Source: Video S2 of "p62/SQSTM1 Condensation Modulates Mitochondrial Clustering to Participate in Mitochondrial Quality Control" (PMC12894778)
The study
The authors use live-cell imaging and an optogenetic tool to study condensation (phase separation) of the autophagy receptor p62, its role in handling damaged mitochondria, and mutations linked to ALS/FTD.

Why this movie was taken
To compare wild-type and mutant p62 in live cultured cells (apparently HEK 293) through intermittent blue light, four cycles according to the related figure. In Opto-p62 the p62 self-oligomerisation domain (PB1) is replaced by Cry2, which self-oligomerises in 488 nm light, fused to mCherry. The greyscale signal should be mCherry-tagged Opto-p62, imaged at 561 nm; no mitochondrial marker is mentioned. Five labelled panels: top, wt, R321C, L341V; bottom, P392L, G425R. A printed clock (labelled min) runs from 0 to about 40; its digits are blurred at the end. The label "Recovering" should mark periods with blue light off. No scale bar is visible.

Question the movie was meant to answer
How does the distribution of each Opto-p62 variant change during repeated blue-light stimulation and recovery, and do the variants differ?

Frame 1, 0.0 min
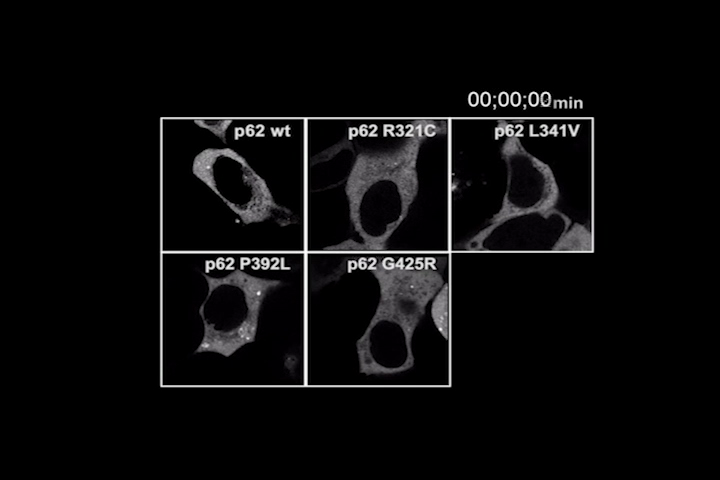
P62 is a scaffold that gathers ubiquitinated cargo, including damaged mitochondria, for autophagy. Normally its PB1 domain links molecules into filaments, its UBA domain binds ubiquitin chains, and its LIR motif binds LC3 on the forming autophagosome. Many weak contacts together let p62 condense into droplets. In Opto-p62, Cry2 replaces PB1, so blue light decides when the molecules oligomerise, and darkness should let Cry2 revert over minutes. The mutations test what the rest of the protein contributes: L341V lies in the LIR, P392L and G425R lie in the UBA, and R321C lies just upstream of the LIR.

At time zero all five variants are mostly dispersed. mCherry fills the cytoplasm fairly evenly and is largely excluded from the nucleus, probably because the fusion is too large to enter passively or is exported. Small dark gaps in the cytoplasm, clearest beside the wild-type nucleus, are probably organelles or vesicles that exclude the protein. A few bright puncta already exist, most in the P392L cell and only one or two in the wild-type and G425R cells. These could be spontaneous assemblies, protein held in autophagosomes or lysosomes, or early Cry2 activation by stray light. With one main cell per variant, this difference cannot yet be credited to the mutation.

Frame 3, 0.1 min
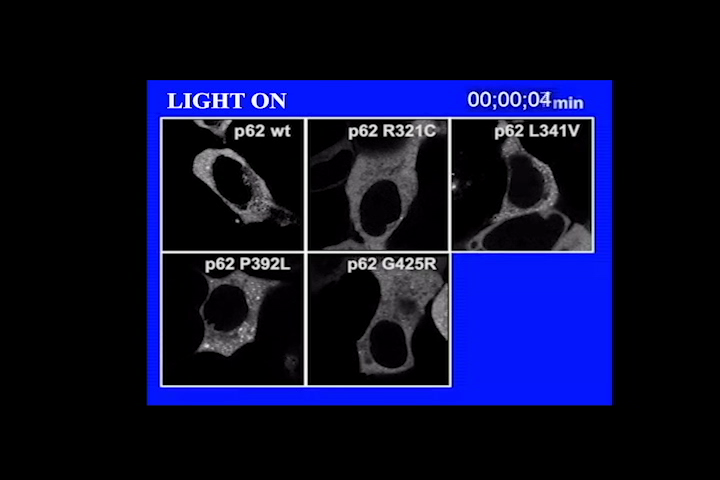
Blue light is now on, and Opto-p62 is starting to cluster in some cells within about 8 s by the printed clock, whose last field runs in thirtieths of a minute. Cry2 activates almost at once and is known to oligomerise over seconds, so these are probably the first small assemblies, with most of the protein still dispersed. The P392L cell has gained many fine puncta around its existing ones, and the upper L341V cell has turned granular beside its nucleus. The wild-type and G425R cells are at most slightly mottled, and R321C stays nearly smooth.

The variants cannot be ranked yet. The larger L341V neighbour remains smooth despite carrying the same mutation, so local concentration, expression level or focal plane could set how soon clusters show. Several earlier spots, in the wild-type cell and in the G425R neighbour, have faded, which suggests they were mobile bodies that left the focal plane or dispersed, rather than fixed seeds for growth.

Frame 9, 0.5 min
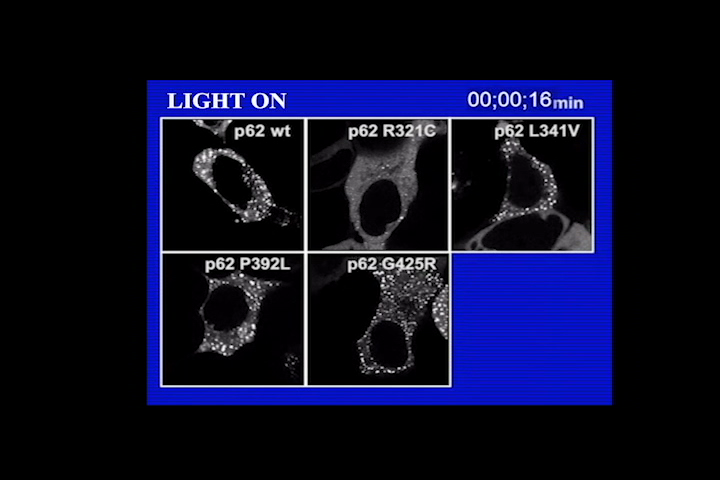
Four of the five variants have now condensed: over about 24 more seconds of blue light, dispersed Opto-p62 has gathered into many bright puncta throughout the cytoplasm, while the cytoplasm between them has darkened, most clearly in G425R. Fine clusters appeared first, then brightened. In the G425R neighbour they also became coarser and apparently fewer, which suggests that small assemblies are merging or larger ones growing at their expense.

G425R went from smooth to densely punctate within seconds, so its slower start meant little. Both UBA mutants and the LIR mutant cluster readily, so normal ubiquitin or LC3 binding is probably dispensable once Cry2 supplies the links; unmodified p62 instead needs both PB1 and ubiquitin binding to form bodies (PMC5939046). Cry2 alone is not enough, however: in the paper's control movie, Cry2-mCherry without p62 stays evenly dispersed through light, so the rest of p62 must contribute.

R321C stays mostly dispersed, with only a few small puncta. This could mean weaker condensation, but both L341V neighbours also remain smooth, and the one at the corner is not obviously dim. Uneven light delivery or cell-to-cell differences therefore remain possible explanations.

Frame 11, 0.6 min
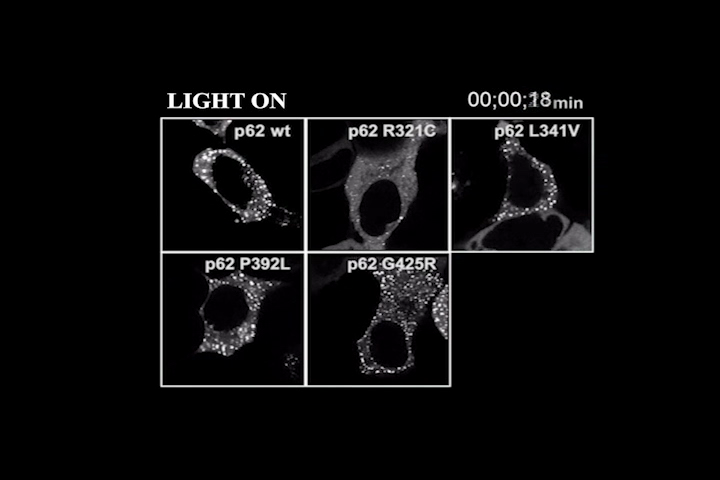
The clusters are holding, with little visible change over about 4 s by the printed clock. Wild-type, L341V, P392L and G425R cells keep dense puncta of similar size and brightness, so the rapid phase of condensation appears to have slowed. Much of the readily recruited Opto-p62 has probably already joined clusters, although a few seconds is too short to show a true plateau.

The movie's light indicator has gone dark while the label still reads "LIGHT ON", so the blue light may just have ended or be between pulses. Either way, persistence is expected: activated Cry2 is known to take minutes to revert in darkness, so this moment says nothing yet about how stable each variant's condensates are.

R321C still holds most of its protein dispersed, with small puncta above the nucleus and near the cell edge. The L341V neighbours also remain smooth, so cell-to-cell variation still competes with a mutation effect.

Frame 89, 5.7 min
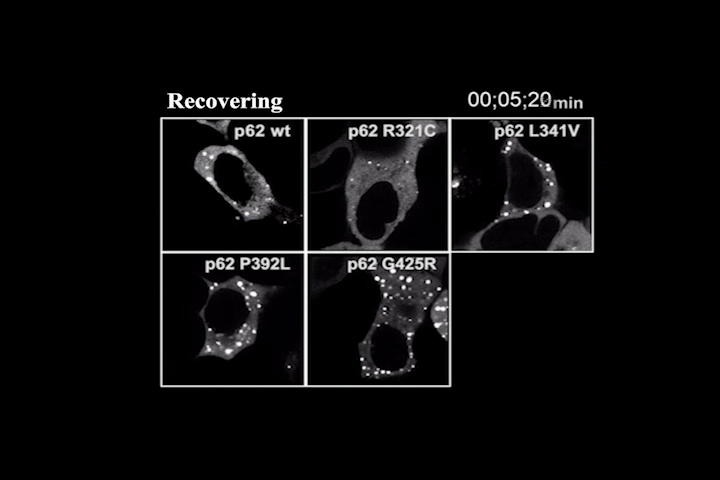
With blue light off, the condensates coarsen first and then begin to dissolve. Over about five minutes the many fine puncta give way to fewer, rounder, often larger bodies, most clearly in P392L and G425R. This suggests liquid-like droplets fusing, or large ones growing as small ones shrink. As Cry2 reverts, weakened links probably let Opto-p62 leave. In the wild-type cell, puncta thin out as the cytoplasm between them brightens, which points to release rather than degradation.

R321C did condense: its puncta became clearer over the first minute or so after the light ended, then dwindled. It is slower or weaker here, not incapable.

Wild-type and R321C cells are now the most dispersed, while L341V and especially the UBA mutants keep prominent droplets. Slower dissolution is possible, but so is higher expression, and L341V's neighbours never condensed.

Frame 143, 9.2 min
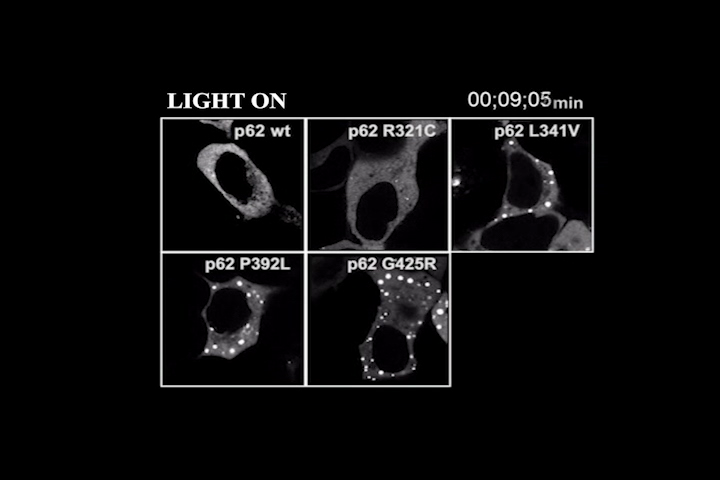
The wild-type condensates have now dissolved almost completely, so its light-driven condensation is reversible within about nine minutes. Its remaining puncta dimmed and vanished mostly before 8 min, leaving Opto-p62 spread through the cytoplasm, again interrupted by small dark gaps. R321C has also returned nearly to its starting state, with only faint specks.

L341V, P392L and G425R lose many smaller puncta but keep their large, round droplets. As Cry2 reverts, small droplets should vanish first because they hold less protein and have more surface for their volume; some may also fuse with or feed larger ones. Persistence could reflect mutant droplets that exchange protein slowly, or total protein still above the threshold for condensation. The wild-type cytoplasm looks brighter than the mutants', but panels may be scaled differently, so expression is not excluded.

The label now reads "LIGHT ON", but the light indicator is still dark, so this is probably the end of recovery. Wild-type and R321C will start the next cycle nearly dispersed; the other three carry droplets over.

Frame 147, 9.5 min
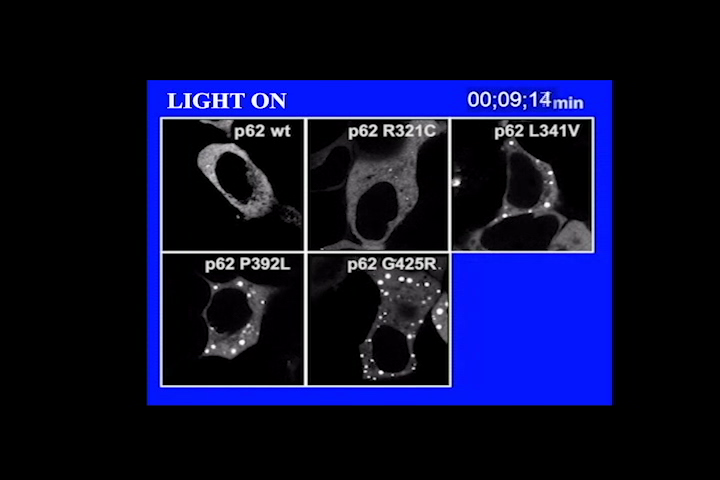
The second blue-light cycle has only just begun, and no variant shows clear new clustering over about 18 s. The light indicator comes on only partway through this interval, so Cry2 has probably had just a few seconds to activate and oligomerise. Wild-type and R321C cells therefore still hold Opto-p62 almost entirely dispersed, with specks that merely come and go, and this delay is not evidence of a weakened second response.

L341V, P392L and G425R keep their large droplets, which are not locked in place: several in P392L shift slightly, and two near the top of the G425R cell move closer together without visibly merging. Such movement could bring droplets together to fuse. The carried-over droplets may also capture newly activated Opto-p62, competing with formation of new puncta.

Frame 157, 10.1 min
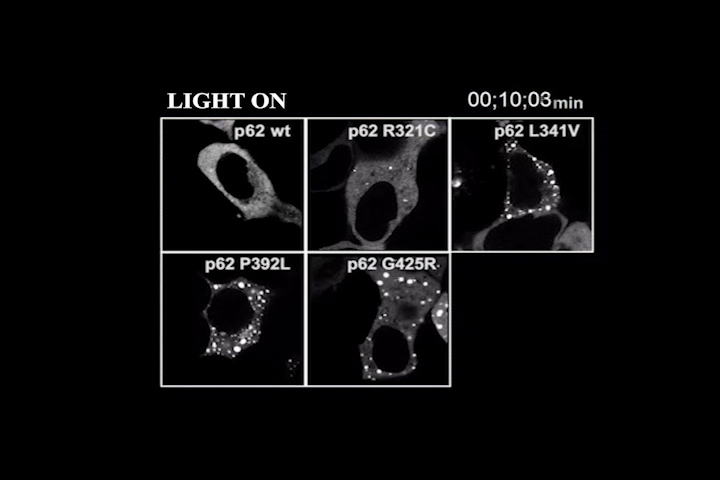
L341V and P392L cells now condense Opto-p62 a second time: roughly 45 s after the light indicator came on, a burst of fine puncta appears within about 8 s, and the cytoplasm between them darkens by about a quarter to a third. Protein that stayed dispersed or was released during recovery is therefore still competent to assemble. A second, faint P392L cell also breaks into puncta. New clusters form all around the surviving droplets, so those droplets have not captured enough activated protein to prevent fresh nucleation. Local oligomerisation is probably faster than diffusion to a distant droplet.

G425R mostly keeps its old droplets without a comparable burst. In its neighbour, one large droplet becomes irregular and elongated, possibly as smaller ones fuse with it or overlap it. Wild-type remains dispersed, and R321C gains only a few brighter spots, the first at about 9.9 min. Since wild-type and G425R condensed strongly in cycle one, this may be a lag, or panels recorded separately and imperfectly aligned in time, rather than lost responsiveness. L341V's neighbours again stay smooth.

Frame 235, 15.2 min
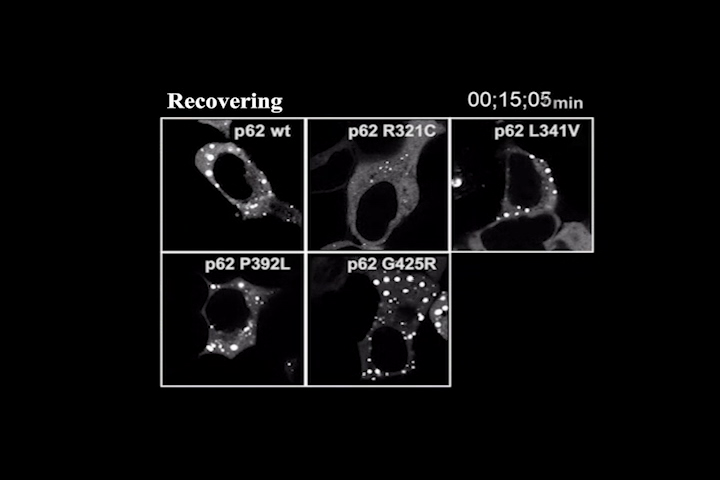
Wild-type and G425R cells do respond to the second light cycle: fine puncta fill their cytoplasm by about 10.4 min, only 8-16 s after L341V and P392L, so their quiet state at 10.1 min was a short lag or imperfect panel timing, not lost responsiveness. R321C also condenses again, but gradually, over about a minute, and into sparse, small puncta.

In the dark, the assemblies coarsen. In G425R, fine puncta disappear while large, round droplets become more prominent and the cytoplasm stays darker than before the response. This points to fusion or transfer into large droplets outweighing net release so far. In P392L and L341V, many small puncta vanish and the cytoplasm brightens, suggesting net release; L341V also loses one large droplet abruptly, which may simply have left focus.

The wild-type cell now keeps several large droplets, whereas at a similar recovery stage in cycle one it was mostly dispersed. This could reflect a stronger second response or slightly less recovery time. Either way, droplet persistence at this stage is not specific to the mutants. R321C is again the most dispersed.

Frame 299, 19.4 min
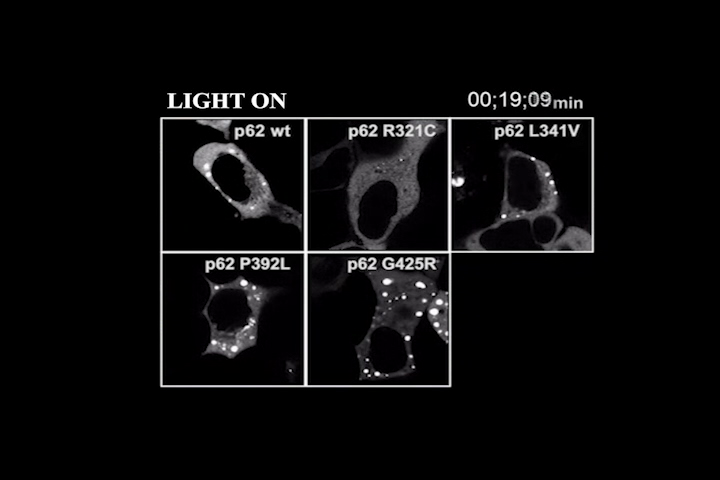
The G425R droplets are coalescing, so fusion now has direct support as one route of coarsening. Near the top of the cell, separate round droplets drift together and touch in pairs by about 17 min. They then become elongated bodies and, by 19.4 min, larger and still slightly oval ones. Such merging implies liquid-like material, and the slow rounding suggests that it is viscous, though overlap in depth could contribute. Small puncta thin out meanwhile, by fusion or dissolution.

In wild-type, release dominates: puncta fade gradually and the cytoplasm brightens. Yet a few droplets survive a dark period about as long as the first, which had cleared them almost completely. Shorter recovery is therefore a less likely explanation than incomplete reversal after the second response. R321C is again nearly dispersed, while L341V and P392L lose smaller puncta but keep several large droplets.

"LIGHT ON" has returned without fresh clustering; as before, the label may precede illumination.

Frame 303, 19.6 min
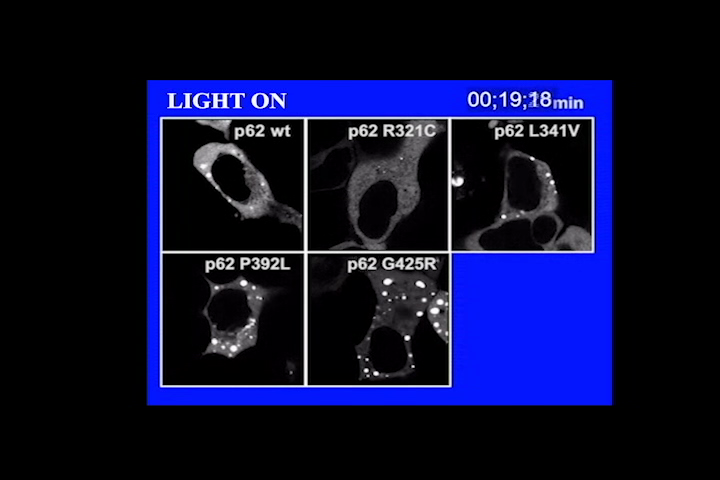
The third blue-light cycle is just starting, and no variant shows a new burst of condensation over about 18 s. The light indicator comes on only during this interval, supporting the idea that the label precedes illumination, so most of this time probably still belongs to recovery. In the wild-type cell, a few remaining puncta along the nucleus and toward the extension look fainter, consistent with continued release of Opto-p62, although a small focus shift could do the same. R321C holds only specks.

The carried-over droplets in L341V, P392L and G425R move slightly but keep their size. The recently merged G425R bodies remain slightly oval, consistent with slow rounding of a viscous material, though 18 s is short. The variants therefore enter this cycle unequally: R321C is almost fully dispersed, wild-type keeps a few droplets, and the others already store part of their protein in droplets, which will complicate comparing their next responses.

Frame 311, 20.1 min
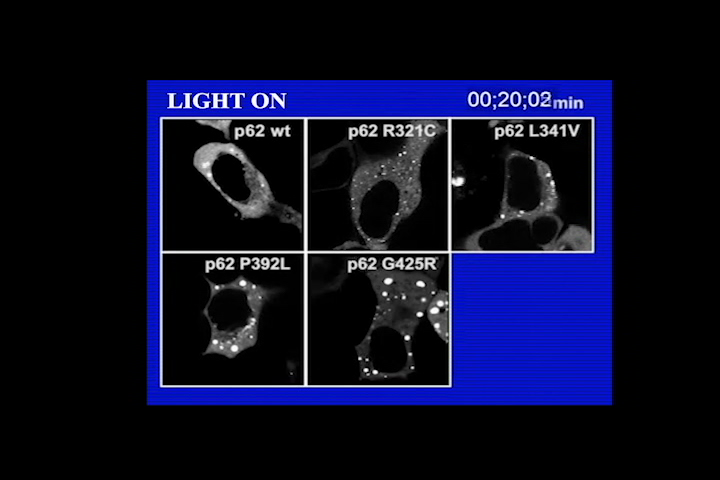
R321C is now the first variant to condense widely: after staying dispersed for most of this 28 s interval, its Opto-p62 gathers into many small puncta throughout the cytoplasm within about 8 s. The cytoplasm between them dims by less than a tenth, so most of the protein probably remains dispersed. Its gradual responses in the first two cycles are therefore not a fixed property, although the small puncta still fit weaker growth or lower expression. L341V also begins to gain small puncta among its older droplets.

P392L and G425R mainly keep their old droplets. Wild-type still loses or dims a few puncta, as if continuing to recover. R321C's first specks also came slightly ahead of the other panels in cycle two, so its lead may reflect a fixed timing offset between separately recorded panels more than faster mutant kinetics.

A bright streak at the edge of L341V's corner neighbour resembles spots seen there during earlier darkness, so it is probably a mobile body rather than clustering.

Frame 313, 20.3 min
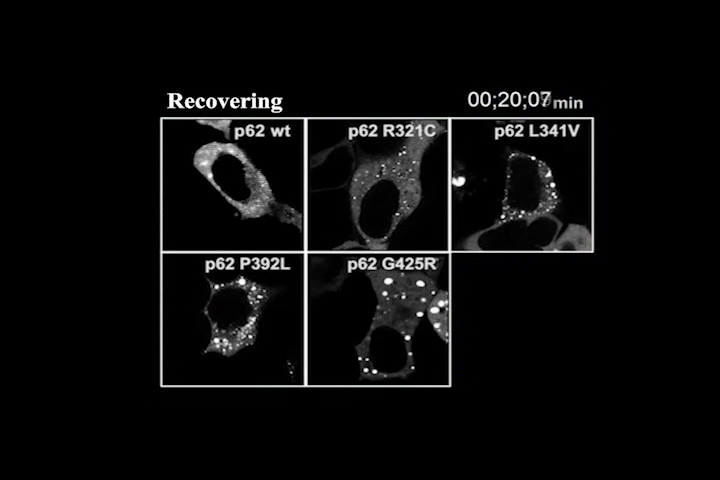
L341V and P392L cells condense Opto-p62 for a third time, within about 10 s spanning the switch to recovery. P392L shows the sharpest burst: fine puncta crowd around its old droplets as the cytoplasm between them darkens by about a quarter, and the faint neighbouring cell becomes punctate too. L341V also gains many puncta along its periphery. Wild-type has at most begun: its slight new graininess is largely neighbouring video frames blended together, and its cytoplasm has hardly dimmed. Cry2 already activated by the light can keep oligomerising after it ends, so assembly continuing into early darkness is plausible, though imperfect panel timing would look the same.

R321C keeps its brighter puncta while some of the finest, along its lower edge, fade or leave focus, perhaps because small clusters are least stable. G425R again shows no new burst, as at this stage of cycle two, when its response came a few seconds later.

L341V's corner neighbour remains smooth, and its bright streak has largely gone.

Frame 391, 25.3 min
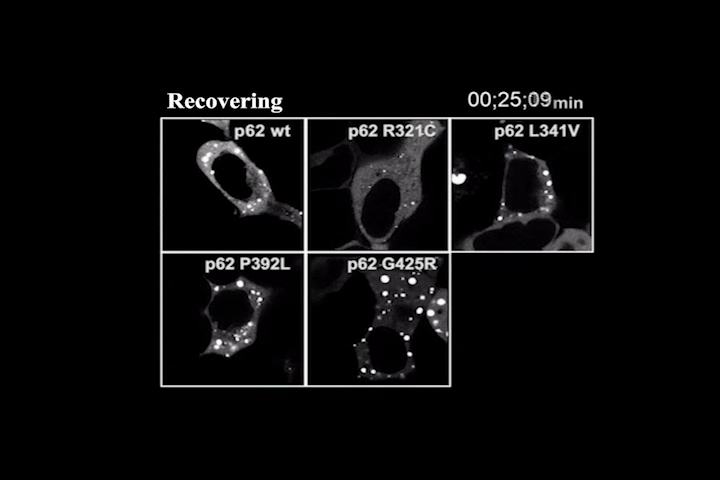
Wild-type and G425R cells complete their third condensation within about 8-16 s of the change to recovery: by 20.5 min puncta fill wild-type, and fine puncta crowd G425R as the cytoplasm between them darkens. Both again trail L341V and P392L by about 8 s, the same order and spacing as in cycle two, which probably reflects a fixed timing offset between panels more than a kinetic defect in G425R.

All variants then lose small puncta over about four minutes. R321C returns to sparse specks with little coarsening, so its clusters probably dissolve before they can grow. L341V and P392L keep a few large droplets while the cytoplasm brightens, pointing to net release, and P392L's faint neighbour loses most of its puncta. Wild-type still holds several rounded droplets while its cytoplasm brightens; recovery is only half over, so this does not yet show incomplete reversal.

In G425R, the previously merged oval bodies have become rounder; one near the top looks oval again around 23 min, then rounds up within about two minutes. This supports viscous, liquid-like droplets, perhaps with another small fusion.

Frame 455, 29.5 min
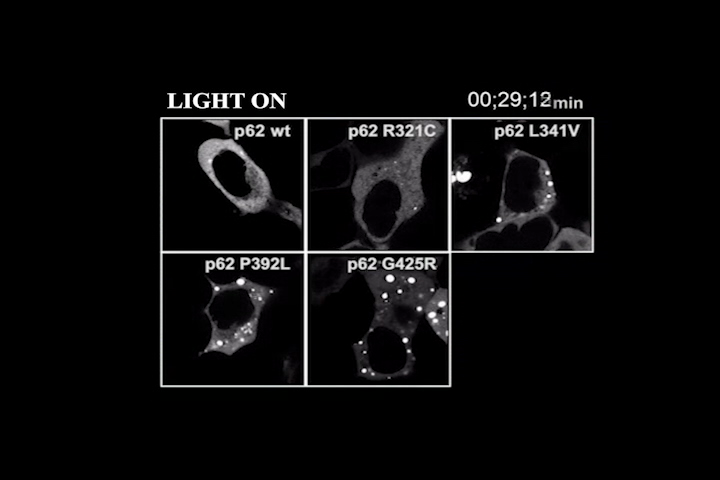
Wild-type Opto-p62 has released almost all its condensates: the remaining rounded droplets shrink and fade over about four minutes, large ones last, leaving the cytoplasm bright and nearly even. This gradual loss fits Cry2 reverting and protein escaping, and the fuller clearance than in cycle two argues against a cumulative trend toward persistence. R321C is also dispersed, with one or two specks.

L341V, P392L and G425R again lose small puncta but keep large droplets, so their greater persistence now recurs. Higher expression could still explain it: P392L's faint neighbour, carrying the same mutation, has now dispersed its puncta. In L341V, two touching droplets beside the nucleus form an elongated body by 27.4 min and become nearly round within about a minute, suggesting liquid-like fusion there too. One sizeable G425R droplet shrinks, so this variant probably also releases protein, unless that droplet is drifting out of focus.

"LIGHT ON" has returned for the fourth cycle, without fresh clustering yet.

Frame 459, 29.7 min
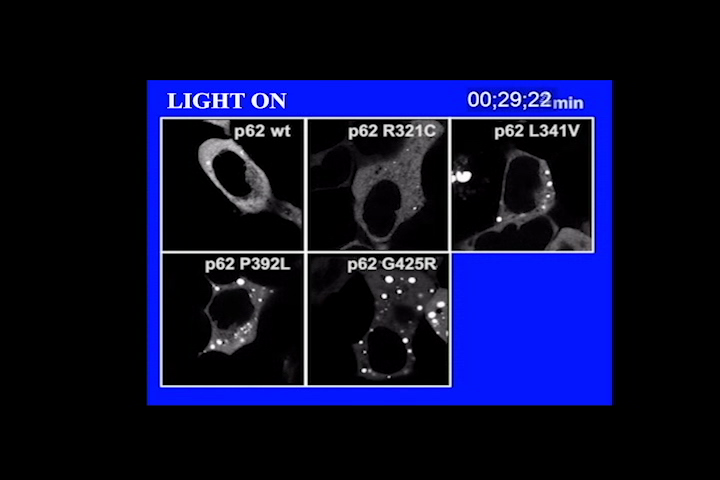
The fourth blue-light cycle is just starting, and no variant shows new condensation over about 20 s by the printed clock. The light indicator reaches full strength only at the end of this interval, so Cry2 has probably had only seconds to activate. Earlier cycles showed a similar lag before fine puncta appeared.

Wild-type Opto-p62 stays dispersed apart from a faint spot or two beside the nucleus, and R321C keeps only specks. These two variants therefore start from a nearly reset state, wild-type more fully than in cycle three. L341V, P392L and G425R again carry over large droplets, so part of their protein is already condensed before the new stimulus takes effect.

Those droplets remain mobile: in P392L a small droplet becomes more distinct beside a larger one near the lower edge, probably by moving or coming into focus rather than by new assembly. L341V's neighbours remain smooth.

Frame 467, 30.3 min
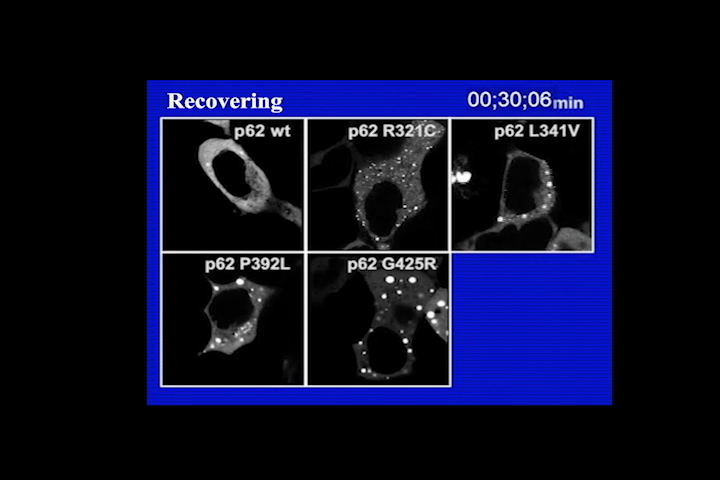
R321C condenses first again in this fourth cycle: after staying dispersed for most of this 28 s interval, its Opto-p62 gathers within about 8 s into many small puncta throughout the cytoplasm. They persist as the label changes to recovery, and the cytoplasm between them dims by only about 8%. Three earlier rounds have therefore not exhausted its capacity to assemble. L341V follows seconds later, with the first faint puncta along its periphery and between the older droplets on its lower side.

Wild-type stays almost fully dispersed, while P392L and G425R keep their old droplets without a new burst. Wild-type and R321C began similarly reset, so leftover droplets alone cannot explain who responds first. R321C responds about 30 s after the light indicator appears, exactly as in cycle three, although it lagged in cycle one. That regularity makes a fixed timing offset between panels the likeliest reason, without excluding real kinetics.

L341V's corner neighbour shows one bright spot, like those seen there several times in darkness, so it is probably a mobile body; most of that cell stays smooth.

